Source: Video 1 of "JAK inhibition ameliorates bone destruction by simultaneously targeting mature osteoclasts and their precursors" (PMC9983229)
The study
The authors use intravital multiphoton microscopy of skull bone in living mice to examine how an oral JAK1-selective inhibitor, ABT-317, affects mature osteoclasts (bone-resorbing cells) and their precursors in a model of inflammatory bone destruction induced by lipopolysaccharide (LPS).

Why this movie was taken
It is part of the tests on mature osteoclasts. Three panels, labelled in the frames: left, steady state; middle, LPS plus vehicle; right, LPS plus JAK inhibitor. LPS was injected into the calvarial periosteum; inhibitor was given twice daily for 5 days, and imaging was done 5 days after LPS. Red is TRAP-tdTomato, a reporter in the cytosol of mature osteoclasts. Green is pHocas-3, an injected pH-activated probe that fluoresces at local acidification by resorbing osteoclasts on the bone surface. Each panel is one visual field followed over time. The methods give a 5 min time resolution; the printed clock runs from 0:00:00 to 0:20:00 (read as 20 min). Scale bar 40 µm.

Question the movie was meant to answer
Do the acid signal and the shape changes of mature osteoclasts differ between the three conditions, and if so how?

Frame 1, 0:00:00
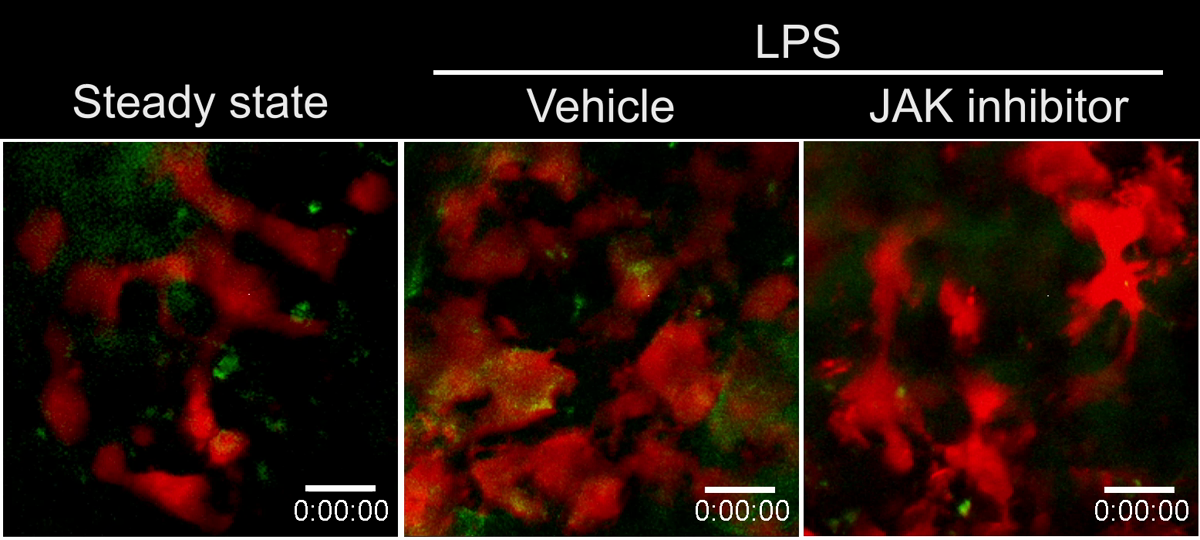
Mature osteoclasts line the inner face of living skull bone, and in this first frame they already differ between conditions. These multinucleated cells form by fusion of monocyte-lineage precursors under M-CSF and RANKL. To resorb, an osteoclast seals its edge against bone and pumps protons through V-ATPase into the gap beneath, dissolving mineral while cathepsin K digests collagen; between bouts it can detach and crawl. TRAP-tdTomato outlines the cell bodies, and pHocas-3 reports acid at the bone surface. LPS raises cytokines such as IL-6, whose receptor signals through JAK1, so the test is whether blocking JAK1 quiets resorption.

At steady state, elongated, fairly smooth osteoclasts form a loose network, with pHocas-3 mostly in scattered foci beside them and one diffuse patch. After LPS with vehicle, broad osteoclasts crowd the surface and pHocas-3 overlaps several cell bodies, consistent with active acid secretion. With the inhibitor, osteoclasts are more separated, and one extends branched arms with a long, thin process; pHocas-3 is limited to a few foci over faint haze. That branching probably reflects a less resorptive, more motile state, but one time point cannot show movement, and each condition is a single field, perhaps at different depths.

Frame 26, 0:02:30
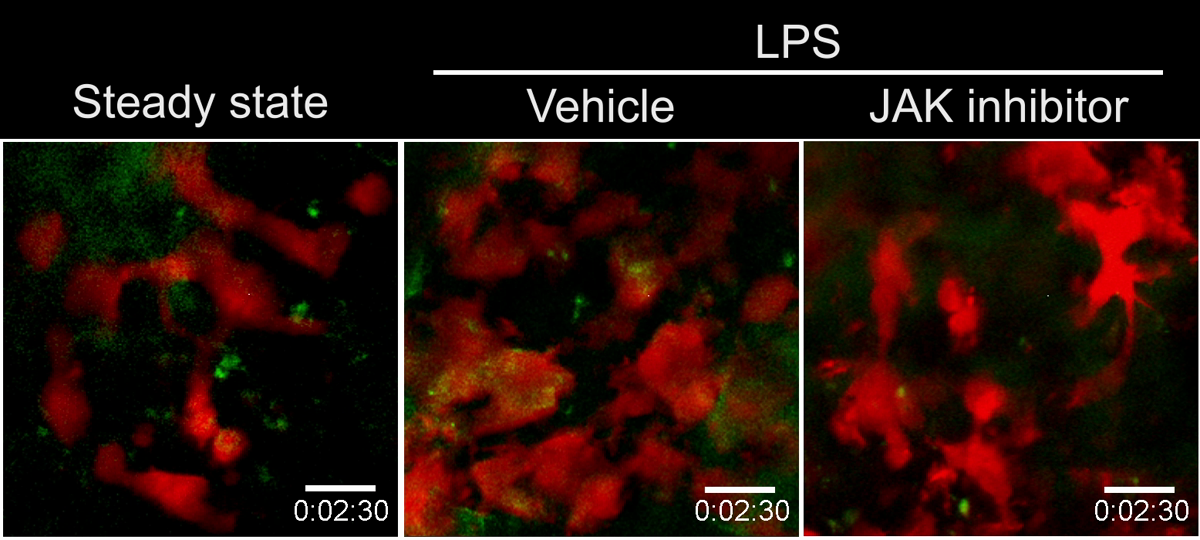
The osteoclasts under JAK inhibitor are reshaping within minutes, while those in the other two conditions hold almost still. The branched cell thickens and smooths its narrow waist, and several blunt fingers on its lower body give way to a few sharp spikes. Its lower side arm shortens and dims, yet the long, thin process persists. Such quick extension and withdrawal probably reflects actin turnover at edges not locked into a sealing zone. This gives the earlier guess of a more motile state some support, although the cell as a whole has not moved away, and a slight focal shift could account for the dimming arm.

At steady state and after LPS with vehicle, osteoclast outlines barely change. Under vehicle the acid signal still overlaps the same broad cells, as expected of osteoclasts anchored over resorption sites, but it is not fixed in place: the brightest pHocas-3 patch, at one corner of the largest broad cell, fades while that cell's average acid signal holds. Under inhibitor, the small pHocas-3 focus on the branched cell shrinks and comes to lie in the notch beside the base of the long process, so acid there has not simply stopped.

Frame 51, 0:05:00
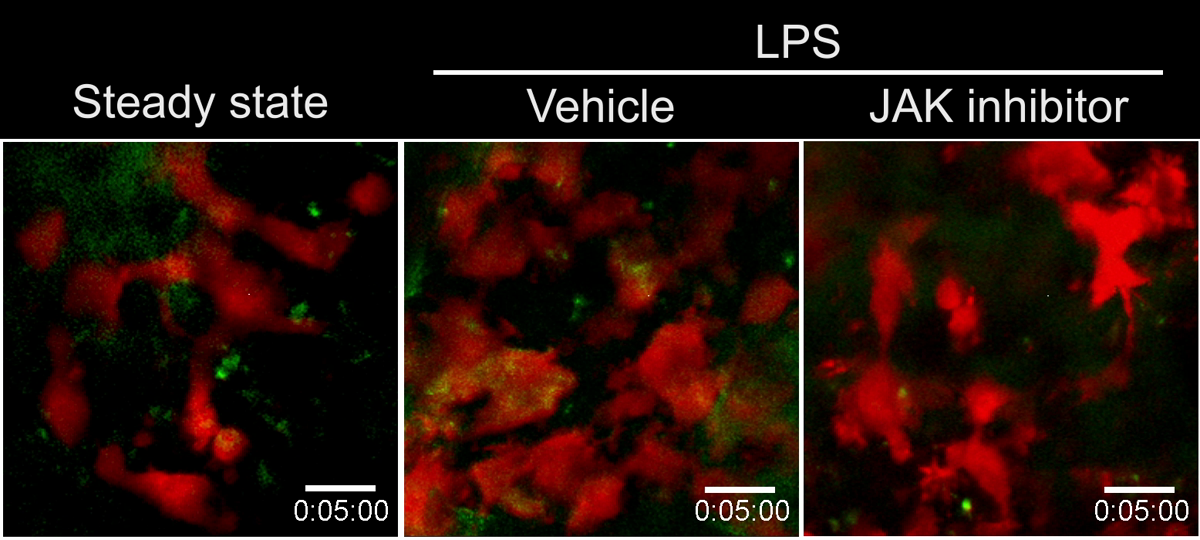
Under JAK inhibitor, the osteoclasts keep remodelling their edges without the cells travelling. The branched cell draws its side spikes into a shorter, pointed corner, tightens its lower body and leaves a small TRAP-tdTomato-positive piece standing apart where its side arm was. Its long process thins, and the patch at the far end shrinks by about a fifth between 2:00 and 4:00 without losing brightness. That fits a contracting piece of cytoplasm, with the process held taut between two ends, better than a part slipping out of focus. The adjoining mass at the branched cell's upper side stays ragged and spiky, and beside the lower osteoclast a bright edge opens into a star of spikes from about 3:00. Protrusive activity is therefore not confined to one cell.

pHocas-3 under inhibitor remains in small foci, one persisting beside the lower cells, so local acidification is not abolished. After LPS with vehicle, osteoclasts largely hold their outlines and the acid signal stays over the same broad cells, consistent with sustained resorption. At steady state most outlines hold too, but one long arm begins to shorten at its tip.

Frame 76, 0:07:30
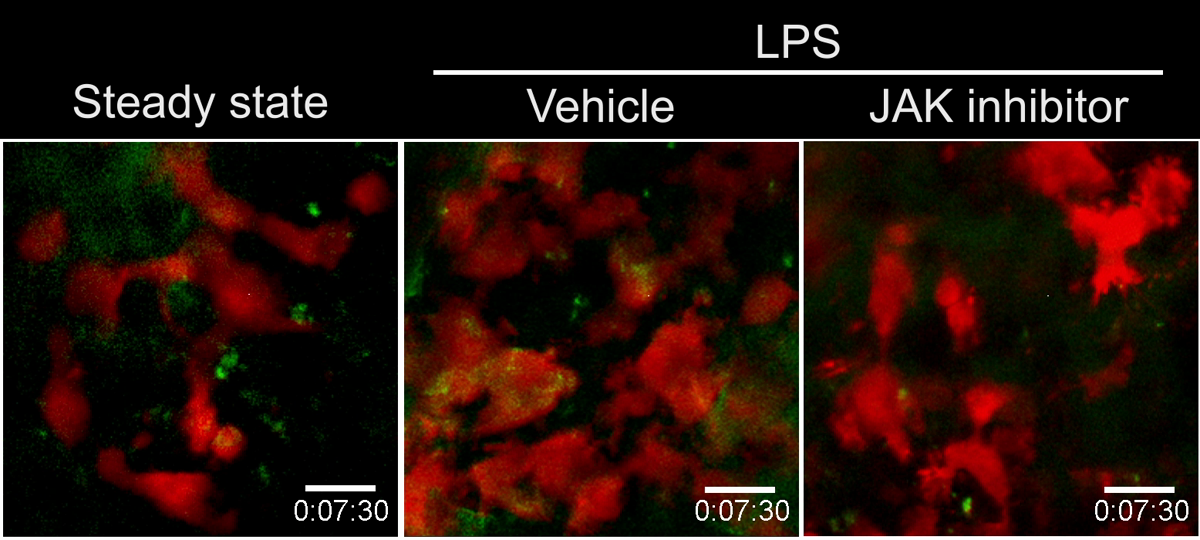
Under JAK inhibitor, the branched osteoclast loses its long process by parting it in the middle. A gap opens within the first 30 s of this interval, and the two ends then draw apart: the near stump shortens into the body over the next minute or so, leaving a ragged, spiked edge, while the far piece pulls back toward the dim TRAP-tdTomato patch it led to. This opposite recoil suggests a bridge under actomyosin tension that thinned until it gave way, and makes focal drift less likely. The patch may be a shed fragment or a neighbouring osteoclast. Osteoclast fission is known from other intravital work (PMC7938889), but nothing here shows whether the patch has a nucleus. Fine strands fanning from the cell's lower edge are probably retraction fibres.

The adjoining ragged mass rounds up with a fringe of short spikes, and the star beside the lower osteoclast persists while finer spikes fan out from it, like a spreading, ruffled edge. Vehicle osteoclasts, with their pHocas-3 signal, stay essentially unchanged. At steady state one osteoclast keeps drawing in a long arm, by roughly 4 µm here, so slow retraction happens without LPS or drug too.

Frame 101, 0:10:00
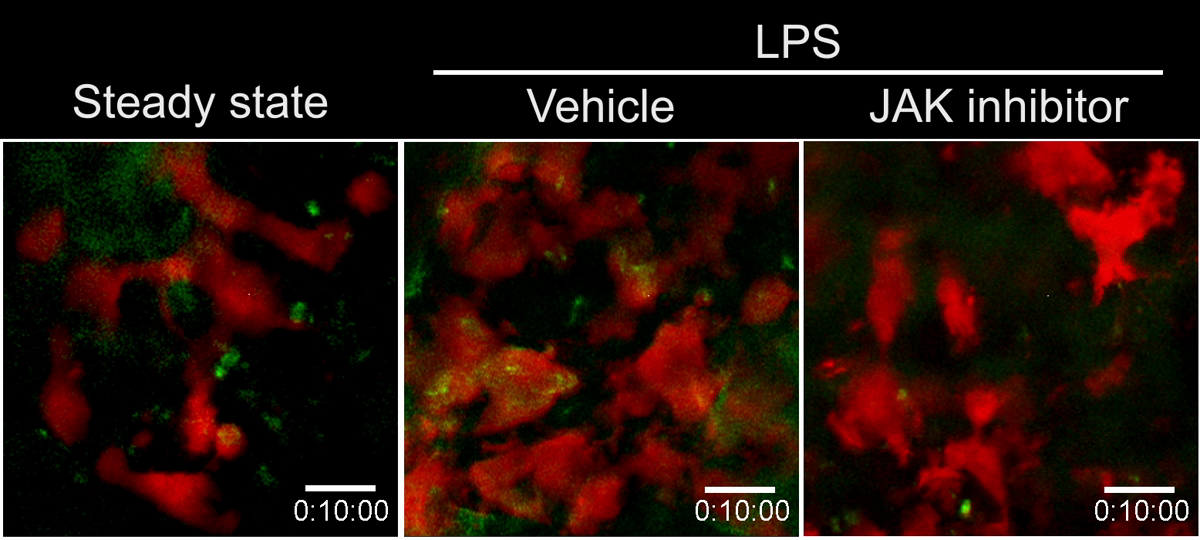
Under JAK inhibitor, the branched osteoclast shifts from recoil to reorganising its edge. Its ragged lower margin gathers into a two-pronged foot, with one spike reaching down and a fine side strand becoming clear by about 9 min, while the flanks above become smooth and concave. Such inward-curved edges between a few points suggest cortical actomyosin tension held by discrete adhesions rather than a broad sealing zone, though no adhesions are labelled here.

The far patch keeps contracting but does not dim, so it is compacting. The faint wisp in the gap is no evidence of a surviving tether: it carries signal in both channels and already lay beside the intact process. The adjoining mass narrows into a lobed arm, a separate two-lobed osteoclast smooths into a spindle, and the lower cell narrows into a pointed tail beside a persistent pHocas-3 focus, so local acid and shape change coexist there.

Under vehicle, the acid signal is being redistributed: within the largest broad cell, bright pHocas-3 foci appear from about 8 to 9 min, which may mark resorption sites forming or reorganising beneath it. Its outline holds. At steady state the long arm keeps shortening slowly.

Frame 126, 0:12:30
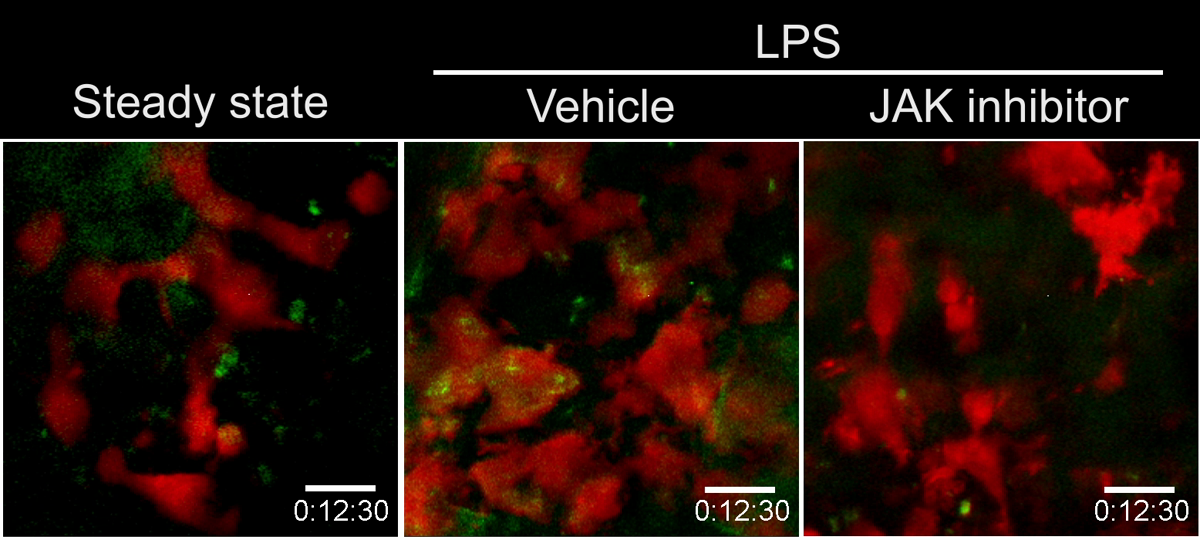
Under JAK inhibitor, the osteoclasts settle into slower edge remodelling. The branched cell's two-pronged foot shortens and fills into a broader wedge with a sideways spike, while its upper side arm narrows and grows a knobbly edge. The far patch compacts from an oblique streak into a small wedge while growing slightly brighter, as cytoplasm gathering into a smaller body would. Its point faces the foot, but the faint strand between them is the one that lay beside the process before it parted, so it cannot be read as a thread under load.

Elsewhere in this field, the teardrop-shaped osteoclast keeps the narrow stalk that has joined it to the lower osteoclast since the start; the stalk is only about 2 to 3 µm wide and neither breaks nor widens much. This may be a lasting contact or thin bridge, but overlap in depth is possible and no mixing of contents can be tested. The lower cell's star of spikes spreads into a ruffled fan, its pHocas-3 focus remains, and the spindle regains its two-lobed shape.

Under vehicle, the bright pHocas-3 foci in the largest broad cell strengthen while its outline changes little. At steady state, the retracting arm leaves a sharpened, pointed corner, so edge motion there is not absent.

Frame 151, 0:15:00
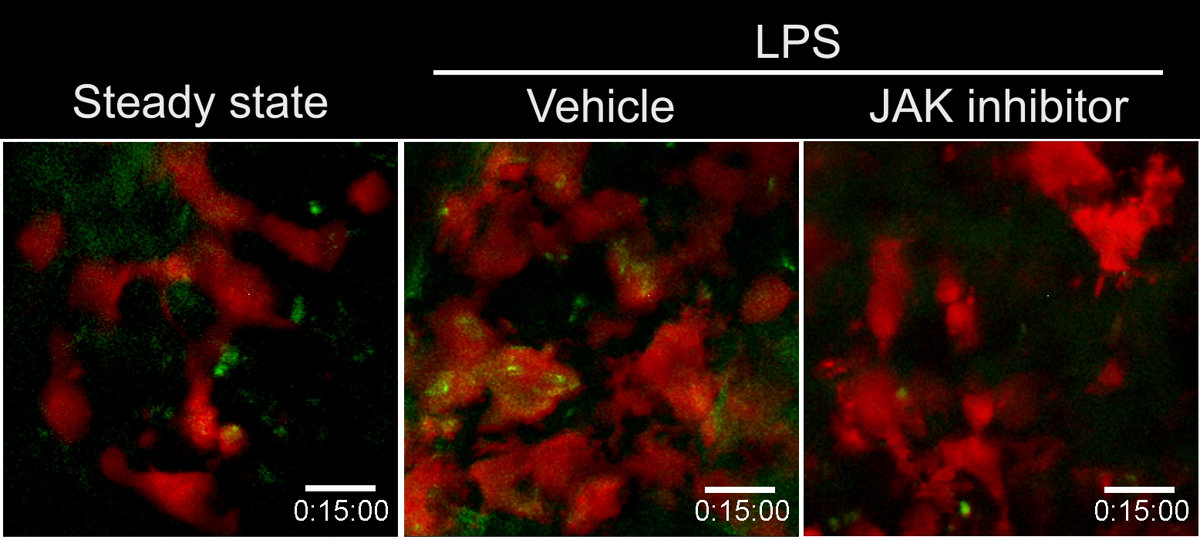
Under JAK inhibitor, the branched osteoclast withdraws its foot and leaves fine material behind. The wedge shortens into a blunt, smoother-sided tip, mostly after about 14:00, while its downward spike stays nearly in place and becomes a thin rod almost separated from the body. The sideways spike breaks up into dim TRAP-tdTomato beads. A body that retreats while its tips stay put suggests adhesions holding retraction fibres as the cortex contracts, although adhesions are unlabelled and a small focal change could hide thin links.

The far patch barely moves, so retracting the foot does not visibly pull it along, as expected if the two are no longer joined. The two-lobed osteoclast, a different cell from the branched one, keeps a narrow waist without separating. The lower cell's ruffled fan spreads until it meets the arm of the osteoclast beside it at about 14:00; whether they only touch or join cannot be told. The teardrop cell's stalk and the pHocas-3 foci near the lower cells persist, so local acid remains.

Under vehicle, the broad osteoclasts keep their overlapping acid signal and bright foci, but one shows a more jagged margin, so their edges are not wholly static. At steady state the long arm draws in a little further and other outlines hold.

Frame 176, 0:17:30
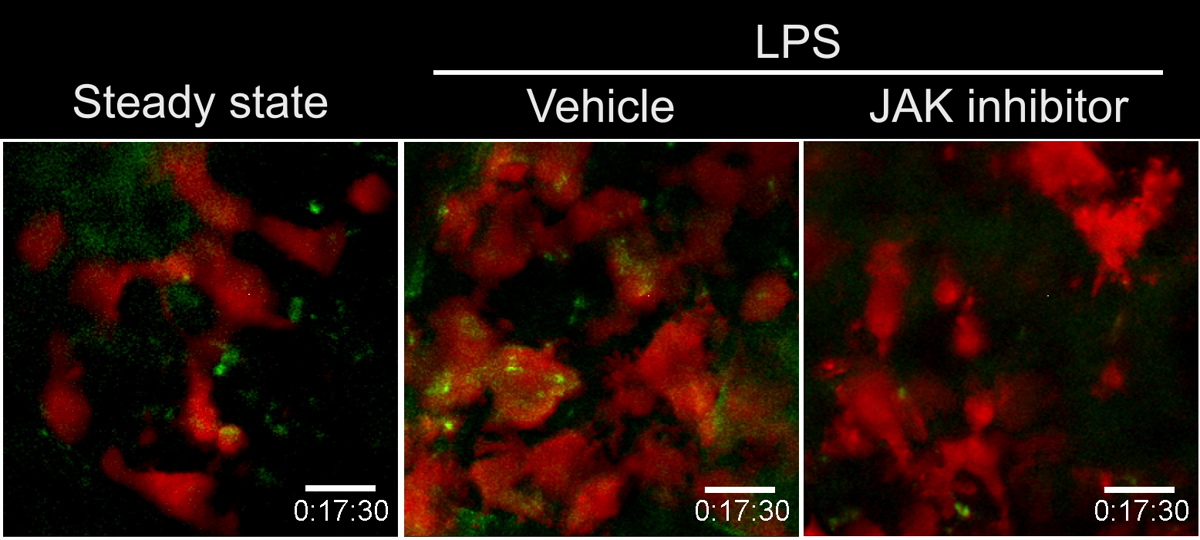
Under JAK inhibitor, the two-lobed osteoclast pulls its halves apart, the main event of this interval. Its waist narrows steadily and gives way between about 16:30 and 17:30; the upper lobe rounds up, and the lower one first stretches and then compacts into a short teardrop, leaving a dark gap. The TRAP-tdTomato beads beside the gap were there from the start, so they are not debris of the split. Cortical contraction thinning a bridge would produce this, so fission is possible, but two touching cells separating would look the same, and a thread could survive out of focus.

The branched cell's foot tapers into a slim, splayed tip. The rod that looked almost detached is now clearly continuous with the body, so it was probably a held protrusion rather than material left behind. The elongated osteoclast nearby keeps a short pointed tail where its thin bridge to the cell below had faded. The pHocas-3 focus by the lowest cells becomes dimmer and more diffuse, while another persists.

Under vehicle, the acid foci in the largest broad cell brighten further as its lower margin begins to round, and a small focus nearby brightens too. At steady state, a link between two upper osteoclasts thins, but most outlines hold.

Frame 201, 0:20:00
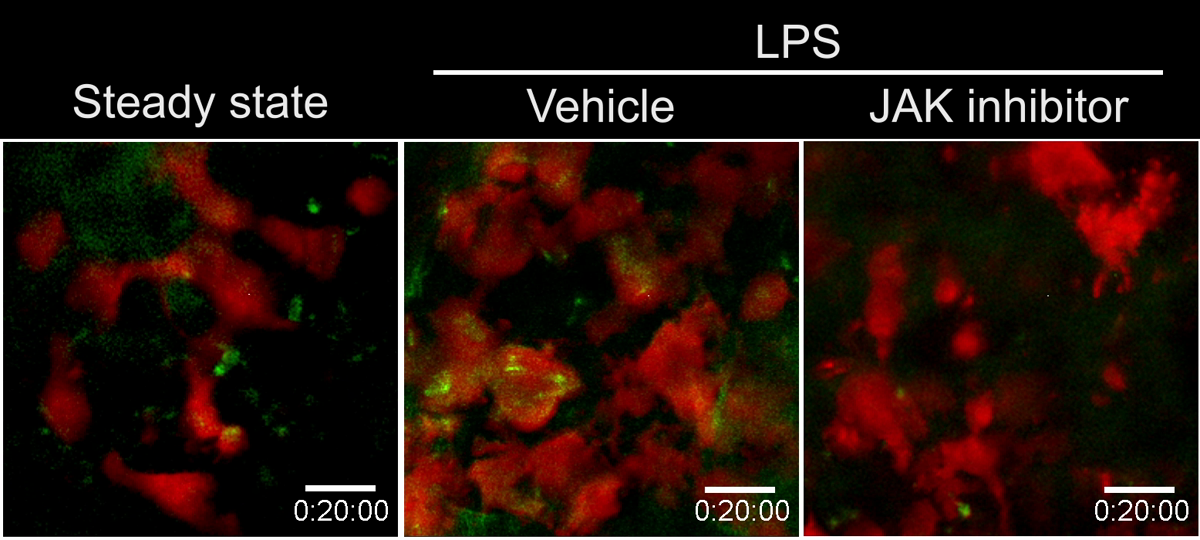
Under JAK inhibitor, the halves of the lobed osteoclast stay apart and the lower one rounds from a teardrop into a ball by about 18:00 to 18:30, as a cortex under tension would do once a pulling link is lost. That fits a break better than drift, but nuclei are unseen, so fission versus separation of touching cells stays open. The branched cell's splayed tip becomes curved, finger-like prongs, and beads stand off its knobbly side arm, probably retraction fibres or shed fragments. The far patch compacts, leaving a small piece beside it.

pHocas-3 foci persist beside the lower cells but stay dimmer than before, in a field whose cell signal is also falling, so bleaching or a slow focal change may contribute. Under vehicle, the largest broad cell rounds its lower margin while its acid gathers into bright foci and a short arc, the strongest acid signal it has shown; only the small nearby focus fades again. This may be a resorption site consolidating as the cell pulls in. Steady-state cells largely hold their shape, though the thinned link between two upper osteoclasts stays faint. Across 20 min, the inhibitor field combines sparse acid with restless edges, consistent with less resorptive, more motile osteoclasts, but each condition is a single field.

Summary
Osteoclasts dissolve bone by sealing their edge against it and pumping protons into the gap beneath; pHocas-3 reports that acid and TRAP-tdTomato shows the cell bodies. At steady state, smooth, elongated osteoclasts kept a largely stable network from 0:00 to 20:00, with acid mostly in foci beside them, although one cell slowly drew in a long arm by about 18 µm, mainly between 4:00 and 16:00. After LPS with vehicle, broad, crowded osteoclasts stayed in place with acid over their bodies. In the largest one, an early bright corner faded, new pHocas-3 foci appeared from about 8:00 to 9:00 and grew to the end, and its lower margin rounded after about 15:00. With the JAK inhibitor, osteoclasts were more separated, acid was sparse, and edges reshaped continually. The branched cell's long process parted between 5:00 and 5:30, both ends recoiled, and its foot shrank to short prongs by 20:00, probably through actomyosin contraction. A two-lobed cell separated into two bodies between about 16:30 and 17:30. These inhibitor cells reshaped without migrating across the field.

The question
Yes, in these fields both differ. Acid signal inside vehicle-treated osteoclasts is about 1.8 to 2.0 times that outside them throughout, about equal to or slightly above the outside level at steady state, and below the surrounding haze under inhibitor, where only a few foci remain. Over successive 5 min windows, the area gained and lost is about a quarter of cell area under inhibitor and about 13% in both other fields. So vehicle and steady-state cells deform equally slowly but differ in acid, and the inhibitor field does not simply resemble steady state. Static, acid-secreting and motile, non-resorbing osteoclasts are known from other intravital work (PMC5775424, PMC6237210), and this contrast fits that pattern. Much of the inhibitor change is retraction, and total TRAP-tdTomato signal there falls about 30%, so bleaching or a slow focal change may exaggerate it; recoil in opposite directions and a patch that brightens as it shrinks show that some is real. The movie answers partly: each condition is one field, depth may differ, and sparse acid was already present at 0:00, so it cannot show the inhibitor causing it. Shape change and acid output need measurement across mice.

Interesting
1. The lobed inhibitor-field osteoclast looks two-lobed at 5:00, a single spindle at 10:00, two-lobed at 15:00 and two bodies at 20:00. This could be reversible constriction ending in fission, or two touching cells. Confidence is moderate for separation, low for fission. A nuclear reporter, z-stacks and photoactivated cytosolic dye would decide.

2. The branched cell's upper arm becomes beaded by 20:00, with small spheres beside it and a dimmer body. Retraction fibres and shed vesicles are possible, but so are apoptosis or photodamage, which would undercut the "motile" reading. Confidence is low on cause. Test with a caspase reporter or annexin V, longer imaging and lower laser power.

3. In the vehicle field, acid concentrates into foci and an arc over the second half, before and while the cell above rounds its margin. This may mark a resorption site forming or reorganising, although a focus shift or probe build-up could contribute. Confidence is moderate that the signal concentrates, low on why. Test with an actin reporter for sealing zones, bone second-harmonic imaging and V-ATPase inhibition.

